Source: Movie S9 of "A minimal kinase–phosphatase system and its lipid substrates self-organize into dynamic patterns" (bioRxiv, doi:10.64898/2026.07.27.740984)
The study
The authors use purified proteins and artificial membranes, without cells, to study two Legionella pneumophila enzymes: MavQ, a kinase that converts the lipid phosphatidylinositol (PI) to PI 3-phosphate (PI3P), and SidP, the opposing phosphatase.

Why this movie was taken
It is part of a set testing how MavQ associates with membranes when given different nucleotides. Here 5 µm silica beads coated with a lipid bilayer (BSLBs; 95% DOPC, 5% PI, trace ATTO 647N PE) are incubated with 50 nM MavQ (25% mEGFP-tagged) and 50 nM PI3P probe mTagBFP2-2xFYVE_Hrs. AMPPCP, a non-hydrolyzable ATP analog, was added before imaging; SidP is not listed. Bead membranes are purple, MavQ orange, PI3P probe blue. Three panels show the same field as channel pairs: MavQ with beads (left), probe with beads (middle), MavQ with probe (right). The white box marks an area shown in a figure. Confocal time-lapse; the printed clock runs from 0 to 240 min over 17 frames. Scale bar 50 µm.

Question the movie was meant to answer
With AMPPCP present, do the MavQ and PI3P probe signals on the beads change over time, and if so, how?

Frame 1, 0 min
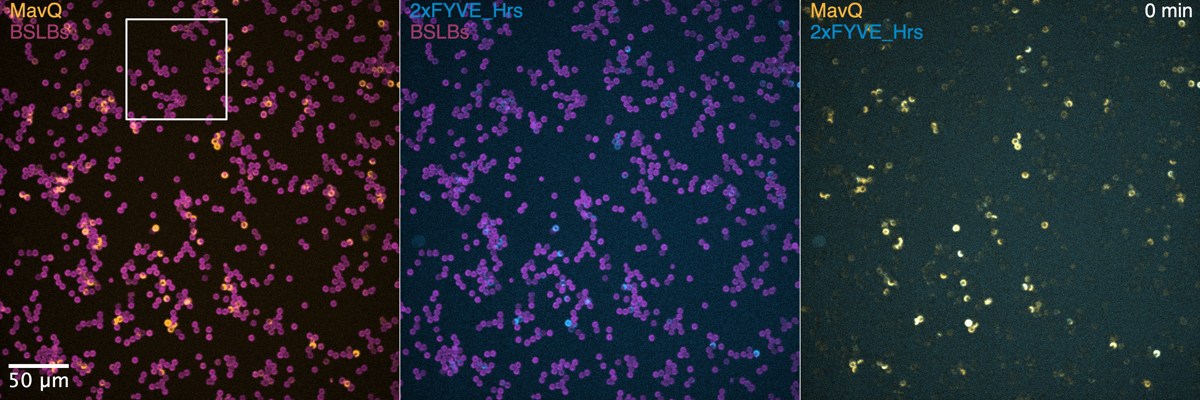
This is a reconstituted lipid-kinase reaction on membrane-coated beads. MavQ normally transfers the terminal phosphate of ATP to the 3-position of PI, making PI3P, which the tandem FYVE domains of the Hrs probe bind. In earlier work MavQ and SidP formed self-organizing patterns on membranes, which suggests that MavQ recruitment is coupled to the lipids it makes. Here AMPPCP should fill the nucleotide pocket without donating a phosphate, and SidP is absent. The experiment therefore asks whether nucleotide-bound MavQ can accumulate on PI membranes without making PI3P; the probe should stay in solution unless PI3P forms.

At the start, most bilayers carry little or no detectable MavQ or probe, and much of the probe appears to be free, as a diffuse signal between beads. A scattered minority, roughly one bead in six, hold strong MavQ, often as rings or crescents, and many of these also hold probe; a similar number show only a faint MavQ ring. Some of the brightest probe-positive beads have weak membrane dye in the close-up, so both proteins may be sticking to exposed silica there. Most MavQ-rich beads carry nearly normal dye, however, so small defects or protein aggregates on coated beads are as likely for the rest. PI3P made by trace ATP is a less likely alternative. One frame cannot settle this; the bare, well-coated beads are the informative ones to follow.

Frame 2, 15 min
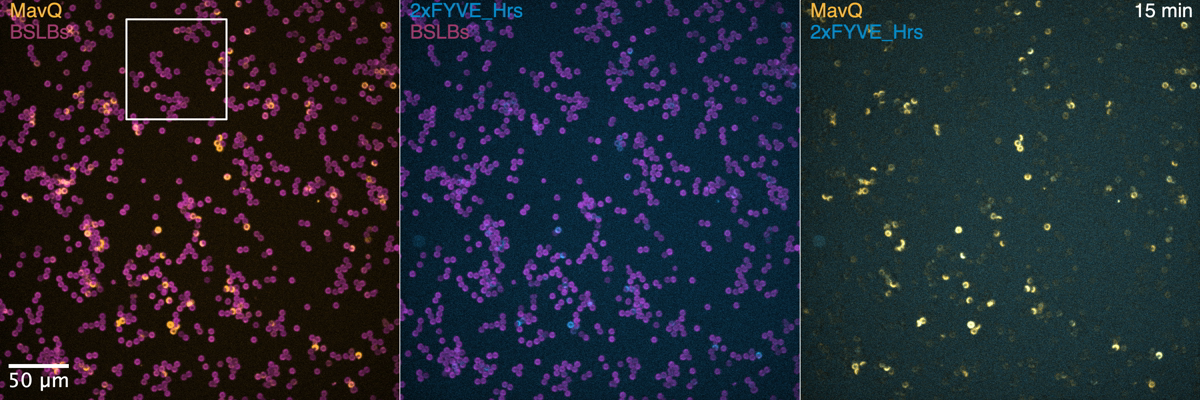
Fifteen minutes with AMPPCP has produced no general MavQ recruitment. Well-coated bilayers remain as bare of kinase as at the start, and the same minority of beads carry MavQ in the same rings and crescents, with the whole field merely shifted slightly. MavQ therefore neither spreads around these beads nor appears on their neighbours. The fixed crescents fit protein held on local defects better than a mobile, lipid-bound pool, which should even out over a fluid bilayer.

The FYVE probe moves opposite to what PI3P synthesis would give. On several of the brightest beads it weakens while MavQ stays, and the diffuse pool between beads looks much the same. This weakens the trace-ATP explanation, since continuing kinase activity should add probe. Slow release is possible, but bleaching of stuck, poorly exchanging mTagBFP2 would also dim the beads while spared probe keeps the solution bright.

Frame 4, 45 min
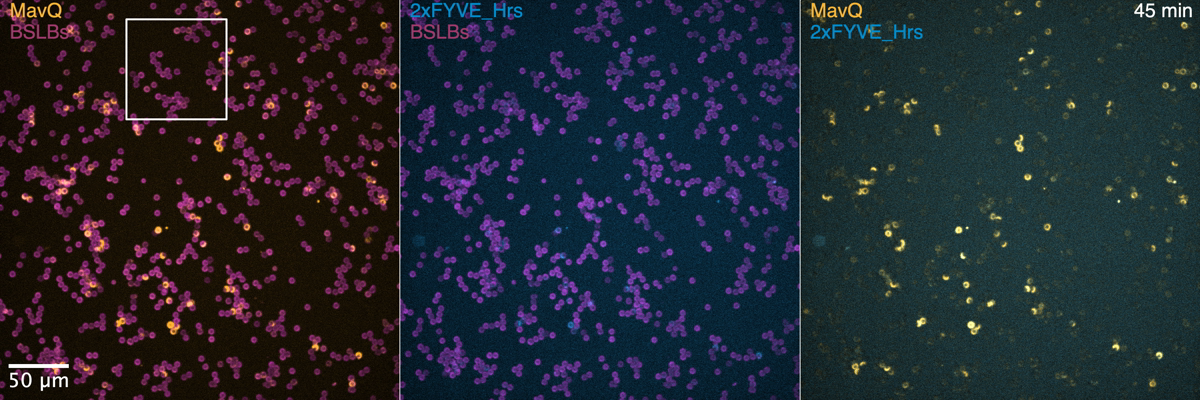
MavQ is still not being recruited to the intact PI bilayers. After 45 min with AMPPCP, the well-coated beads look as bare as before, while the same minority keep their MavQ rings and crescents. Slow delivery is not the reason: in the companion ATP movie (S8), essentially every bead gains MavQ within 15 min, and many times more by 45 min. More probably, MavQ with a non-hydrolyzable nucleotide binds PI too weakly to accumulate, and needs its product PI3P to build up on the membrane. That link remains a guess, because this movie cannot confirm that AMPPCP occupies the pocket.

The FYVE probe on the marked beads loses roughly another 40% of its 15-min signal, and no new probe-positive bilayers appear, so there is still no sign of PI3P synthesis. Bleaching or slow release could each explain the fading. A small speck carrying MavQ and probe, with little membrane dye, now sits beside one bright bead; two similar specks arrived elsewhere by 15 and 30 min. They are probably protein aggregates settling out of solution, which fits nonspecific sticking.

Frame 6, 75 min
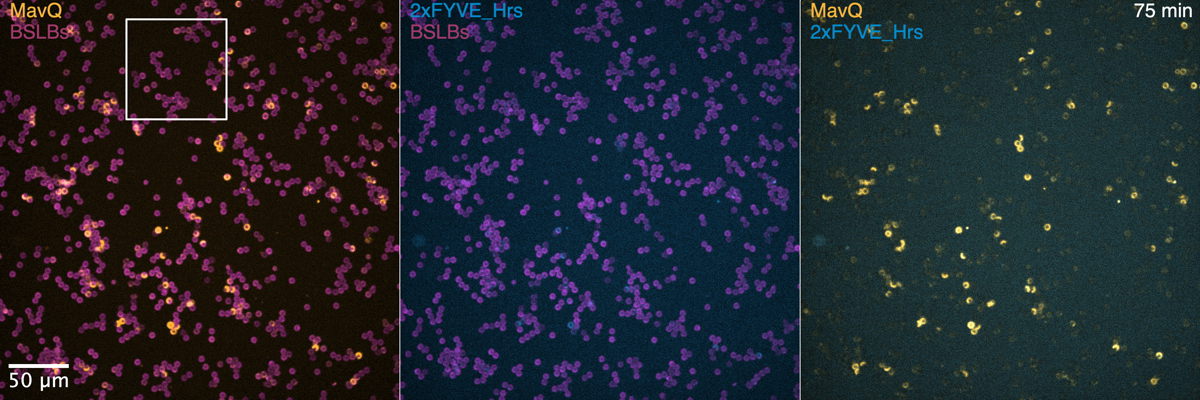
The system is essentially unchanged between 45 and 75 min: well-coated PI bilayers still recruit no detectable MavQ, and the same minority of beads hold it in the same rings and crescents at similar strength. If trace PI3P were slowly building toward a positive-feedback threshold, individual beads should begin to switch on and gain both kinase and probe. That is what happens in the companion movie with the slowly hydrolyzed analog AMPPNP (S10), where over a third of beads have switched on by 60 min. None visibly does here, even where bare bilayers touch MavQ-rich beads, so the bound kinase is not seeding its neighbours. This fits a kinase that cannot make its product with AMPPCP, though a longer lag is still possible.

The FYVE probe on the few marked beads drops by about another quarter while the solution pool looks similar, so PI3P synthesis remains undetected. The MavQ-bearing specks have kept their places, as expected for aggregates settled on the glass, and their probe signal is steady. If those specks contain the same probe, light exposure alone is not bleaching it much, and the loss from beads looks more like slow release.

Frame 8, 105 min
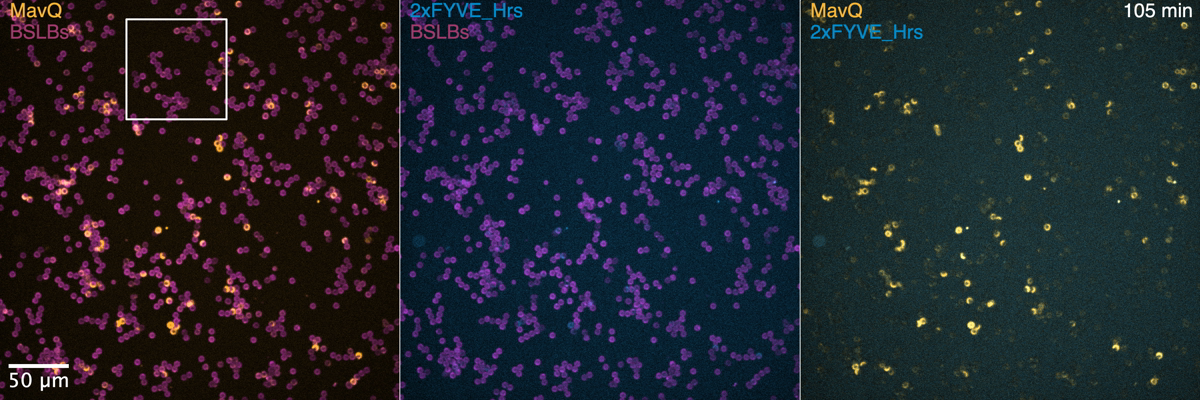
MavQ and the PI bilayers stay in the same state through 105 min. Well-coated beads still recruit no detectable kinase, and the MavQ-positive minority keep their rings and crescents with no clear gain, loss or spreading. One loose pair of touching beads swings round between 75 and 105 min: the MavQ-bearing member travels about 10 µm, twice its diameter, and its crescent turns with the pair by more than a right angle, while its partner stays almost bare. That MavQ is therefore fixed to the bead surface, held neither by the glass beneath nor by a free flow around the bilayer. Such retention continues to favour protein trapped at defects or as aggregates, although without a recovery-after-bleaching test, slow exchange with solution at constant occupancy would look the same.

The FYVE probe gains no new beads, and its faint marks on the old ones are now barely above background. The diffuse signal between beads dims by about 7%, but equally in the kinase and probe channels, and the companion ATP and AMPPNP reactions show a similar dip at about this time. It is therefore probably a shared optical background change, not probe bleaching or consumption. PI3P remains undetected.

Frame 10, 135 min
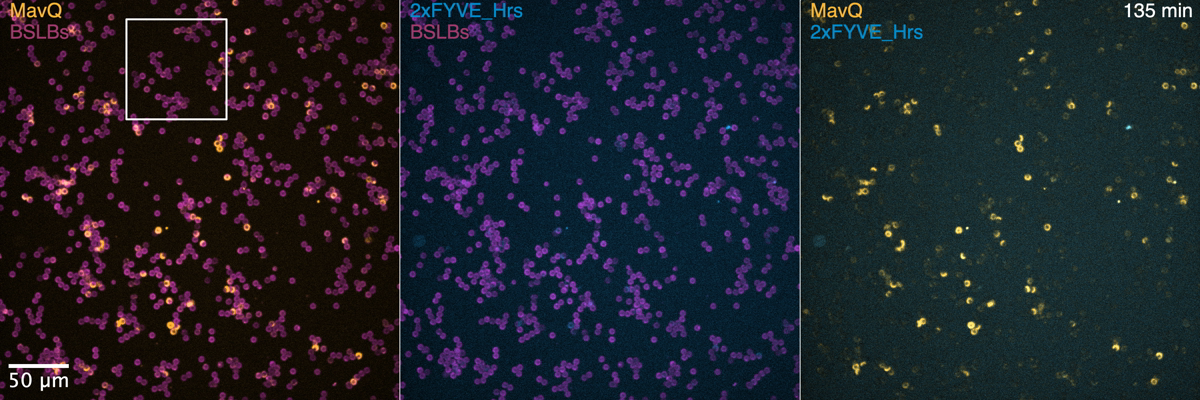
MavQ still does not accumulate on the well-coated PI bilayers at 135 min, and the same minority of beads keep their rings and crescents with no clear gain or spreading. More than two hours without a single bead switching on makes a long lag before positive feedback less likely, especially as about six beads in ten have switched on by now with slowly hydrolyzed AMPPNP (companion movie S10).

The one new event is in the probe channel. A compact FYVE-positive speck appears among the beads by 120 min and shifts about 10 µm by 135 min, with a weaker but detectable MavQ signal. PI3P made on a bilayer should instead mark a bead's rim and stay with that bead, so the speck is probably a drifting protein aggregate or a fluorescent contaminant. It does show that the probe channel can still register a bright object, although it says little about sensitivity to sparse PI3P. Beads beside it gain no probe, and the old bead marks stay near background, so PI3P synthesis remains undetected.

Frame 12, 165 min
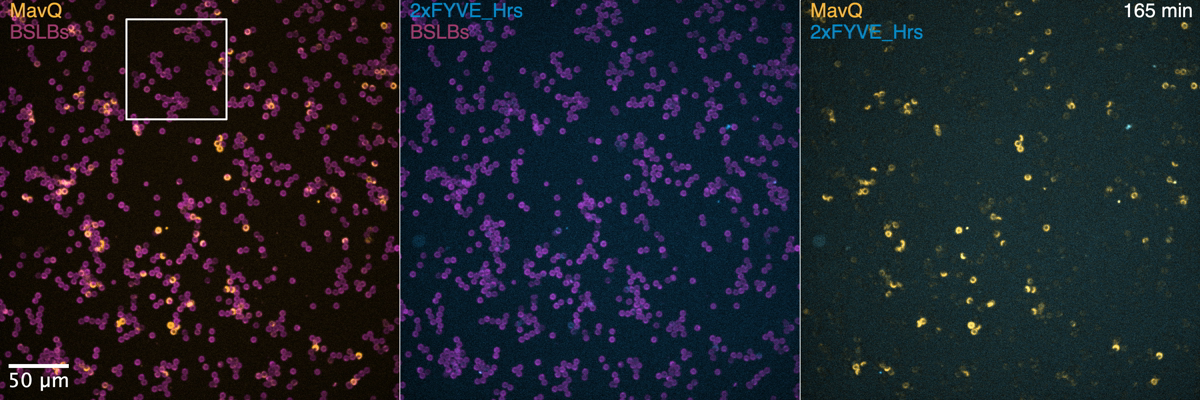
MavQ and the PI bilayers remain in the same state through 165 min: well-coated beads recruit no detectable kinase, and the MavQ-positive minority keep their rings and crescents without clear gain, loss or spreading. One MavQ-ringed bead slides by about its own diameter, mostly by 150 min. It moves together with the bare beads touching it, keeps its ring, and passes no visible kinase to them, again as expected if the protein is held tightly on that bead.

The FYVE-positive speck that was drifting has stayed in place since 135 min, so it has probably settled on the glass or a bead. A couple of smaller specks appear by 150 min and also stay put; one carries some MavQ signal, the other no clear extra. They are compact points, not signal spread around a bilayer, so they are more likely protein aggregates or settling debris than PI3P. The diffuse probe pool is steady over this interval, so no appreciable loss of probe into specks or onto beads is evident. PI3P synthesis is still undetected.

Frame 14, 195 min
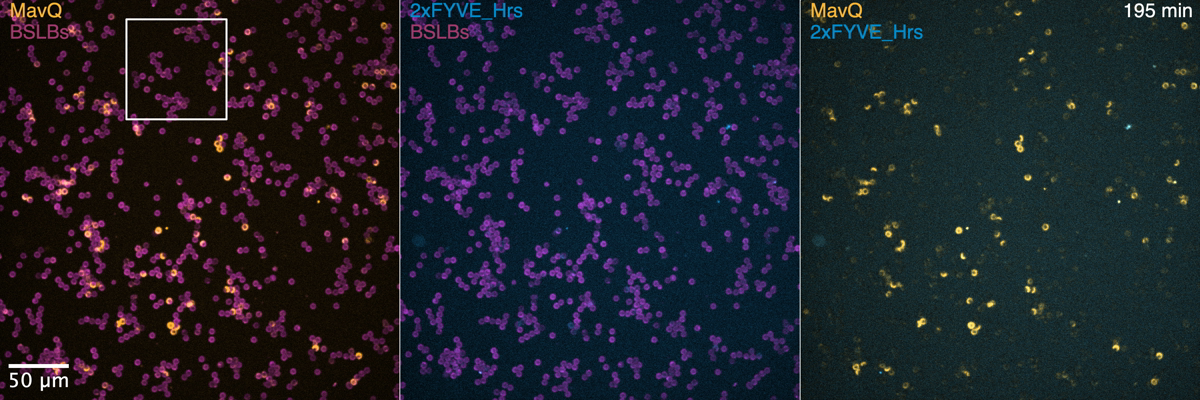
MavQ and the PI bilayers show no biochemical change between 165 and 195 min. Well-coated beads still recruit no detectable kinase, and the MavQ-positive minority keep the same rings and crescents. One MavQ-bearing bead moves by about its own diameter among its neighbours and keeps its signal, while the beads around it gain none, again as expected for tightly held protein.

The membrane dye still outlines most beads as complete rings after more than three hours, so loss of the bilayers cannot explain the missing MavQ. The dye does not report PI itself, however, so it cannot prove that the substrate is accessible. Nor does the movie show that free MavQ is still active this late, which makes the early frames the stronger evidence against recruitment with AMPPCP.

The FYVE-positive specks stay in place and no bead rim gains probe, so PI3P remains undetected.

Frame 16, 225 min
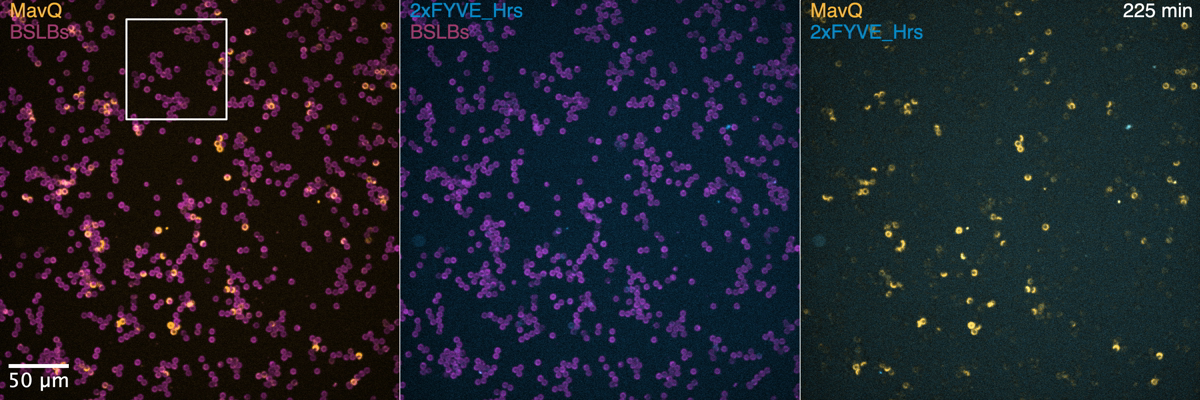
MavQ and the PI bilayers show no visible biochemical change between 195 and 225 min. Well-coated beads remain without detectable kinase, and nearly all the MavQ crescents keep both their strength and their orientation. Most beads are therefore hardly rolling, and the bound protein is not spreading around them.

MavQ-positive beads carry, on average, about as much membrane dye as the others, so exposed silica can explain at most a few of them. Small defects, lipid clumps or MavQ aggregates on otherwise coated beads could hold protein just as firmly.

The FYVE-positive specks stay in place and no bilayer rim gains probe. Through nearly four hours with AMPPCP, then, MavQ recruitment and PI3P synthesis both remain undetected. In the companion movies from the same set, ATP loads every bead with MavQ within 15 min, and AMPPNP switches beads on one by one over hours. The simplest reading is therefore that AMPPCP does not support MavQ accumulation because no phosphate is transferred, although this movie does not show that AMPPCP occupies the pocket or that this particular mixture was active.

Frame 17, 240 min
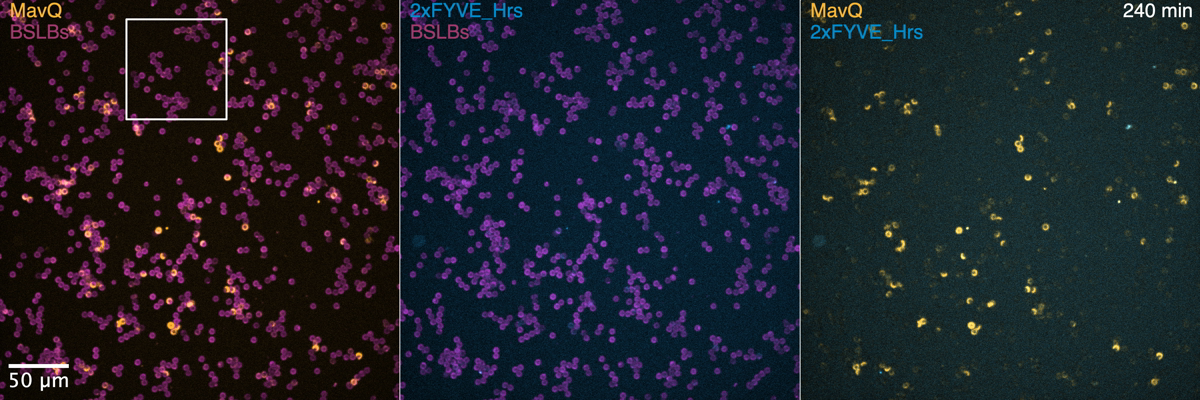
MavQ and the PI bilayers end the experiment as they were at 225 min: well-coated beads still hold no detectable kinase, and the MavQ-positive minority keep the same rings and crescents. No bead rim gains FYVE probe. The broad, faint probe-channel disc beside the beads has no membrane-dye ring and lies at the same place in the field in the companion movies, so it is an optical artefact, not PI3P on a bilayer.

Over four hours, the only clear bead-associated change was fading of the probe on a few beads, about two-thirds of it by 45 min, while their MavQ persisted. Of the initially MavQ-poor beads that could be followed from 15 min to the end, none switched on, whereas with AMPPNP (movie S10) most did. Adding AMPPCP thus does not support detectable recruitment or PI3P synthesis at 50 nM kinase. A need for phosphate transfer, with PI3P then helping to retain MavQ, remains the likely explanation.

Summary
MavQ normally uses ATP to convert PI to PI3P, which the 2xFYVE probe binds. AMPPCP should occupy the nucleotide pocket without donating a phosphate, so the reaction tests whether MavQ accumulates on PI bilayers without making product.

At 0 min most bilayers carry no clear MavQ or probe, while a scattered minority already hold MavQ in rings or crescents, some with probe, and others show faint MavQ rings. By 15 min the probe on the marked beads has dropped by about 40%, and by 45 min by about two-thirds, but their MavQ remains. From 45 to 240 min the same beads keep their MavQ, and well-coated neighbours, even touching ones, gain none. Occasional beads move and carry their MavQ with them; one crescent turns with its bead pair. Specks carrying both MavQ and probe arrive by 15 to 45 min, and mainly FYVE-positive ones from about 120 min; they settle without marking bead rims. The diffuse signal dims by about a fifth between 60 and 120 min, equally in both protein channels and with similarly timed dips in companion reactions, so it is probably optical. The membrane dye still outlines most beads at the end. The pre-existing MavQ is probably protein trapped at bilayer defects or as aggregates.

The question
MavQ shows no clear change with AMPPCP: the same minority is positive from start to end, and none of the 138 initially MavQ-poor beads that could be followed from 15 to 240 min switched on. The PI3P probe does change, but by loss: it fades on a few beads, mostly by 45 min, and no bead rim gains it.

The companion movies show what recruitment looks like. With ATP (S8) every bead gains MavQ and probe by 15 min; with slowly hydrolyzed AMPPNP (S10) most beads switch on individually over the four hours. The movie therefore answers the descriptive question clearly, within its detection limit. Set beside those reactions, it supports a need for phosphate transfer, with PI3P then retaining MavQ, but it does not prove AMPPCP binding or protein activity in this mixture, and cannot separate hydrolysis itself from the PI3P it makes.

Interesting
1. MavQ stays for four hours as fixed crescents on some beads, and these beads carry about as much membrane dye as the rest. A fluid bilayer should spread mobile protein, so the kinase is probably immobilised at defects, lipid clumps or aggregates (moderately sure). Bleaching part of a crescent, and testing PI-free bilayers and bare silica, would show whether it exchanges and whether it needs PI.

2. Probe and MavQ part company: beads lose FYVE signal early while keeping kinase. Settled specks under the same illumination keep most of their probe-channel signal for hours, which favours slow release over bleaching if they contain the same probe; they could instead be fluorescent debris (low to moderate confidence). The released probe could have been stuck, or bound to a little PI3P present at the start. Varying the light dose, adding fresh probe late, or using a FYVE mutant that cannot bind PI3P would separate these.

3. MavQ-rich beads never switch on bare beads they touch. The bound MavQ may be unable to exchange, or unable to seed recruitment without PI3P (the lack of spread is clear, the cause is a guess). Adding ATP late, or mixing in PI3P-containing beads, would test whether free MavQ remains competent and whether product alone recruits it.

